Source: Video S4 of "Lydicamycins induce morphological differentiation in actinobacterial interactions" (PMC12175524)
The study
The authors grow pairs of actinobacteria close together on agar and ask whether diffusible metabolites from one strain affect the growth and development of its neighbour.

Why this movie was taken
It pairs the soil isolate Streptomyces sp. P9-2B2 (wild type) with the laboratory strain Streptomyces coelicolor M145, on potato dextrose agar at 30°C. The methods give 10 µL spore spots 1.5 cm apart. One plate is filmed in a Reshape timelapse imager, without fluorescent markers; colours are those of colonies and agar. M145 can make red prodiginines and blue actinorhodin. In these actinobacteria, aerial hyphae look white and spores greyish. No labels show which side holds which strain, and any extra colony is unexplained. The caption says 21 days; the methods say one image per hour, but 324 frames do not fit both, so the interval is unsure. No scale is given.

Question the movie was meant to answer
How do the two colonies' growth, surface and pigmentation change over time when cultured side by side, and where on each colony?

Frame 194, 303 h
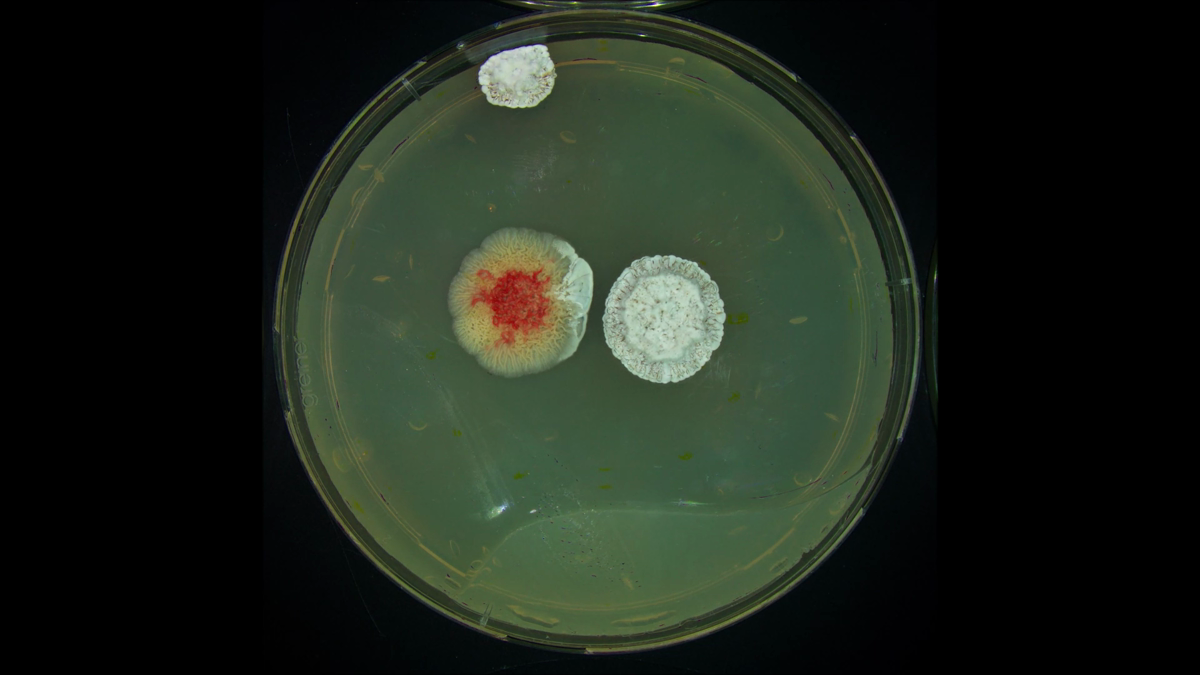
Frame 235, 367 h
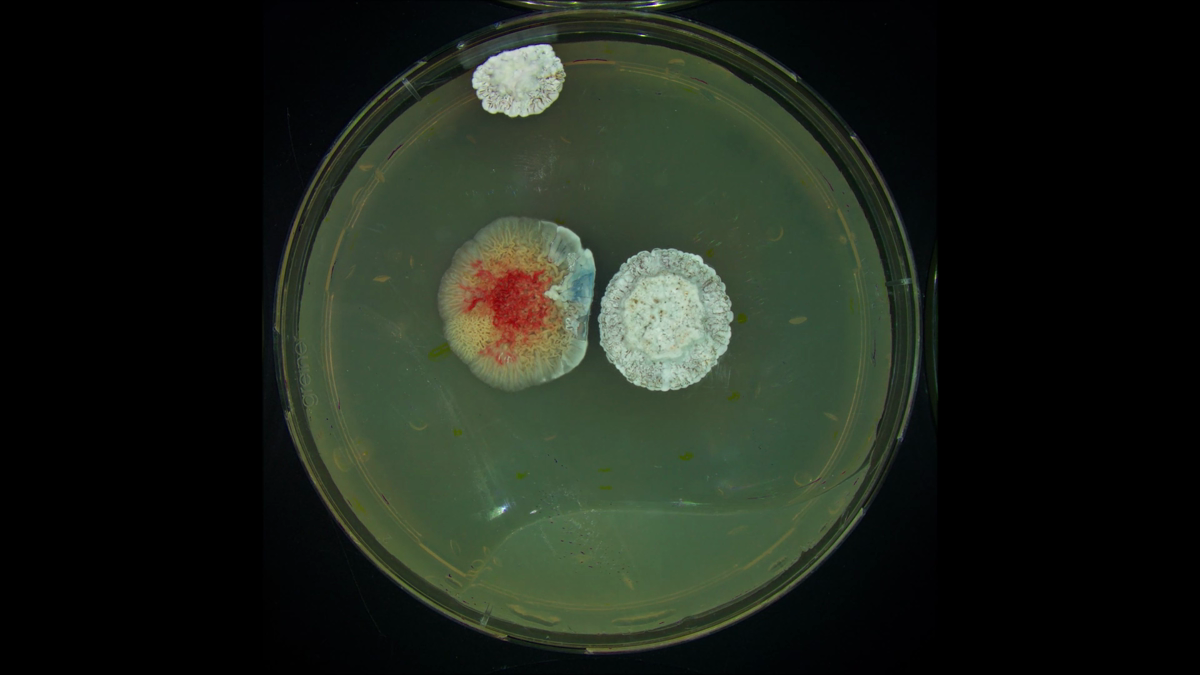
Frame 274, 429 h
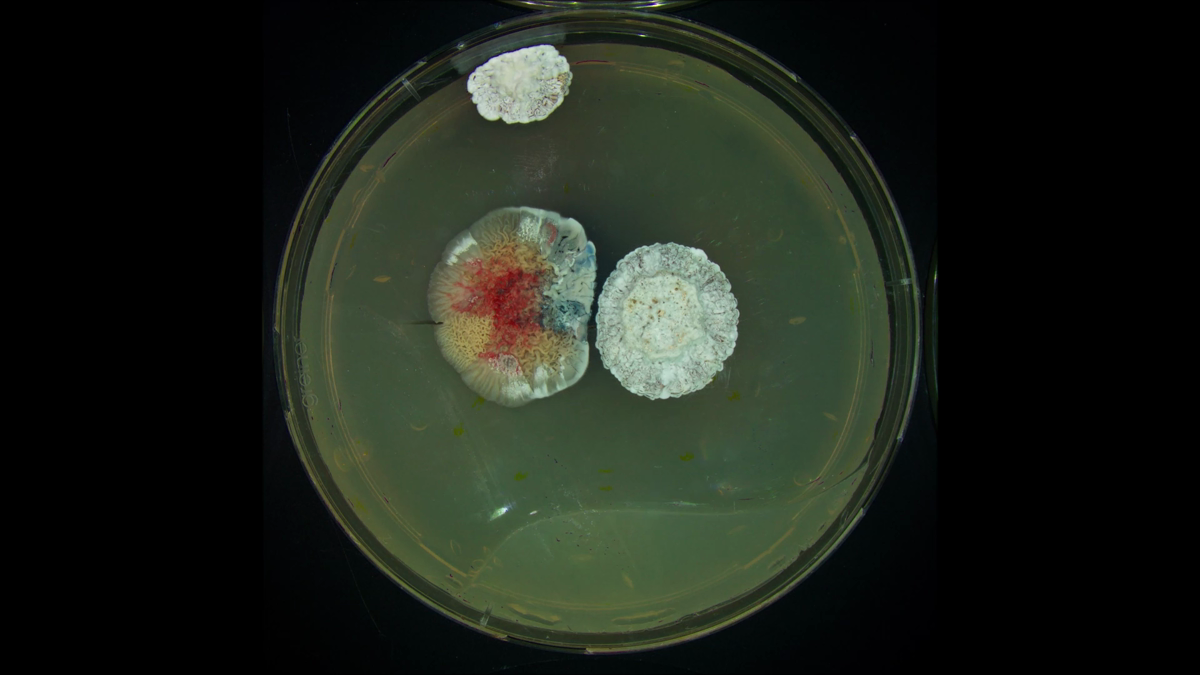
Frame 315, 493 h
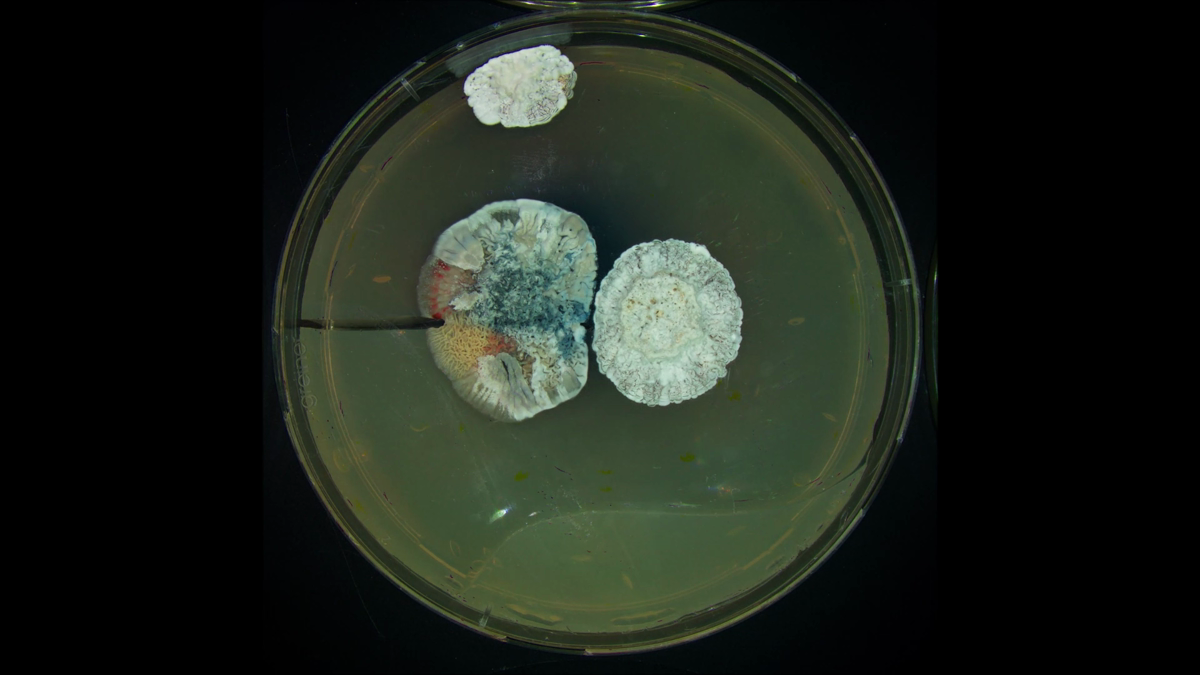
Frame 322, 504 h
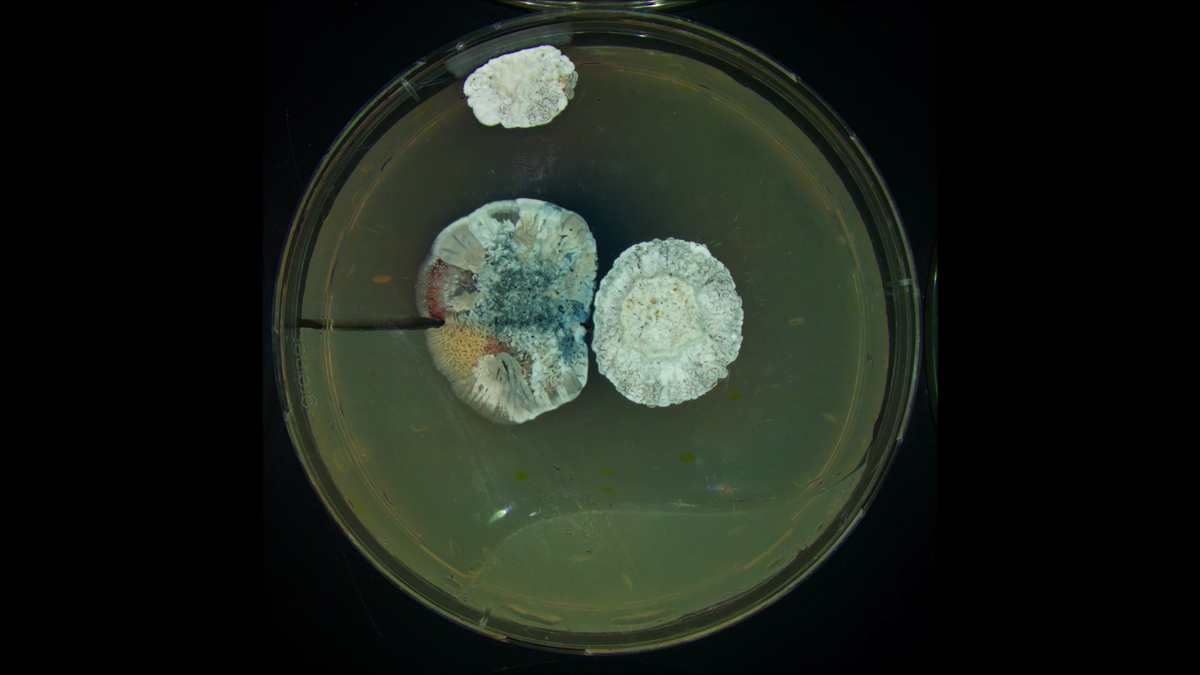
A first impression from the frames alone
The unconverted yellow sector predates the agar split, so it may be a distinct lineage. Seen: by about 301 h, and sharply by 388 h, this sector is a brighter yellow with a finer pitted texture, and red branches stop at its borders. The crack is not visible at the far margin until about 424 h and enters close to one existing border of the sector. The sector stays free of coat, red and blue to 504 h. My earlier notes partly credited the split with shielding it, but the sector came first. Established: S. coelicolor colonies readily throw genetic variants, including ones with chromosome-end deletions and altered antibiotic production or differentiation. Inference: this may be a spontaneous variant that neither reddens nor responds to the neighbour's signal, or the border may be a mechanical weak line that guided the crack.

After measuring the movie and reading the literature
Yellow wedge predates agar split; split marks its end
On the one plate filmed, a yellow pitted wedge of a Streptomyces coelicolor colony was in place about ten days before the agar split, but its strip beyond the line of the split later lost its yellow, so the wedge did not stay unchanged as a whole and the split may help explain why the rest stayed yellow.

What cannot be settled comes first. There is one M145 plate, one sector and one split; the cells were not restreaked, and the crack cannot be seen beneath the colony. Cause is untested.

Streptomyces sp. P9-2B2 (the white colony on the right, by inference) stands beside S. coelicolor M145, which turns yellow, red, then grey-white and blue, starting on the facing side. On its far lower-left flank one wedge is still yellow at the last frame. The first reader noted that it is older than the split and proposed a distinct lineage that neither reddens nor answers the neighbour.

The age claim holds and is stronger than stated. The notches bounding this lobe, near 128 and 166 degrees, appear by frames 80-90 and keep their angle. Its surface is the least radially ridged of seven lobes at 15 of 15 sampled frames from 110 to 250; later another lobe equals or passes it. The slit appears at frames 271-272. Descent from a few founders is plausible but inferred.

The claim that the wedge stays unchanged does not hold. Above the continued line of the slit, a strip of the sector loses its yellow at median frame 296.5, close to the ordinary lobe beside it at 299; just below the line 92% keeps it to the end, and farther below all of it. The last yellow edge runs along that line rather than the old sector border. The same line cuts ordinary tissue: in 7 of 7 bins at x 92-147 colour is lost 19.5-32 frames later below than above, against 0-2 frames on a line 25 px higher.

Several measurements go against a simple reading. Steps as large occur near lobe borders and white wedges without a crack; nearest the neighbour, tissue above changed just before the slit showed; tissue just inside the sector was 7.5-11 frames later than tissue above it at x 60-75. The lower sector border held back a white wedge, and my line misses the right-hand slit by about 12 rows. The strip's new colour may also be overgrowth or diffused pigment, so its cells are not proven able to convert. Low redness is not special, since another lobe is as pale.

I conclude that an early lobe supplies the texture and red borders, and that the split probably helps explain which part stays yellow. A mild variant remains open; a full non-responder is less likely but not excluded.

The passages read in the source paper mention neither sector nor split; Fig. S10 could not be viewed. Variants in S. coelicolor colonies are well known. Times assume 21 days. Deliberate cuts and restreaking would separate the causes.

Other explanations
A) Genetic variant. For: sharp borders, stable pitted texture, lower border held to frame 322. Against: the strip above the line lost yellow in step with its neighbour (1 strip), and redness matches another ordinary lobe. Full non-responder 15% (overgrowth or pigment diffusion not excluded); mild variant 35%.
B) Non-genetic lobe with denser wrinkles. For: the whole margin is lobed and lobes redden and whiten wedge by wedge. Against: only 1 of 7 lobes is persistently pitted. 50%.
C) Far position alone. For: the far rim changes late. Against: the mirror arc 218-240 deg had lost yellow by about frames 310-320, and the step is straight. 15%.
D) Sector border guided the crack. For: the slit meets the margin near the 166 deg notch. Against: the later colour step runs through the sector. Entry at the notch 35%; guidance throughout 5%.
E) The straight step is an ordinary lobe border. For: comparable steps exist elsewhere. Against: it crosses sector and ordinary tissue and continues the slit. 20%.
F) Drift or lighting: drift below 1 px, global jumps only at frames 112 and 307. Rejected.
A and B concern the origin; C and E concern the survival, so they do not sum to one.

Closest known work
Nearest opened: PMC11923614: S. coelicolor colonies gather mutants with altered colour or no aerial hyphae in part or all of the colony, more with age and competitors; same species and kind, but scored after replating, without timing a sector in place. What is left as new: timing of one sector before an agar split and the colour step at the split, on one plate.
Also opened: PMC9046218, deletion mutants including a bald lineage; PMC10302056, M145 variant with 704 genes lost and poor ACT and RED; PMC8262882, prodiginine and aerial programmes move outward as separate waves; PMC7760128, prodiginines postpone sporulation. Abstract only: PMC10958774, sectors form at expanding fronts even without selection. One search each for agar cracks and cut-agar barriers gave no match in the titles and abstracts returned; that is weak evidence of absence.

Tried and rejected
Redness as a marker of the sector: rejected, another lobe is equally pale. The first margin tracer failed after frame 110; the replacement still misreads near 252 deg. Angular windows hid the strip because they averaged both sides of the line. Placebo lines: 25 px higher is clean at x 92-147 (0-2 frames) but not at x 60-75 (7.5-11) or x 148-163 (18-24); 40 px higher gives up to 22.5 frames of opposite sign at x 60-75; 20 px lower is confounded by the white wedge and censoring. Automatic detection of the right-hand slit was ambiguous.

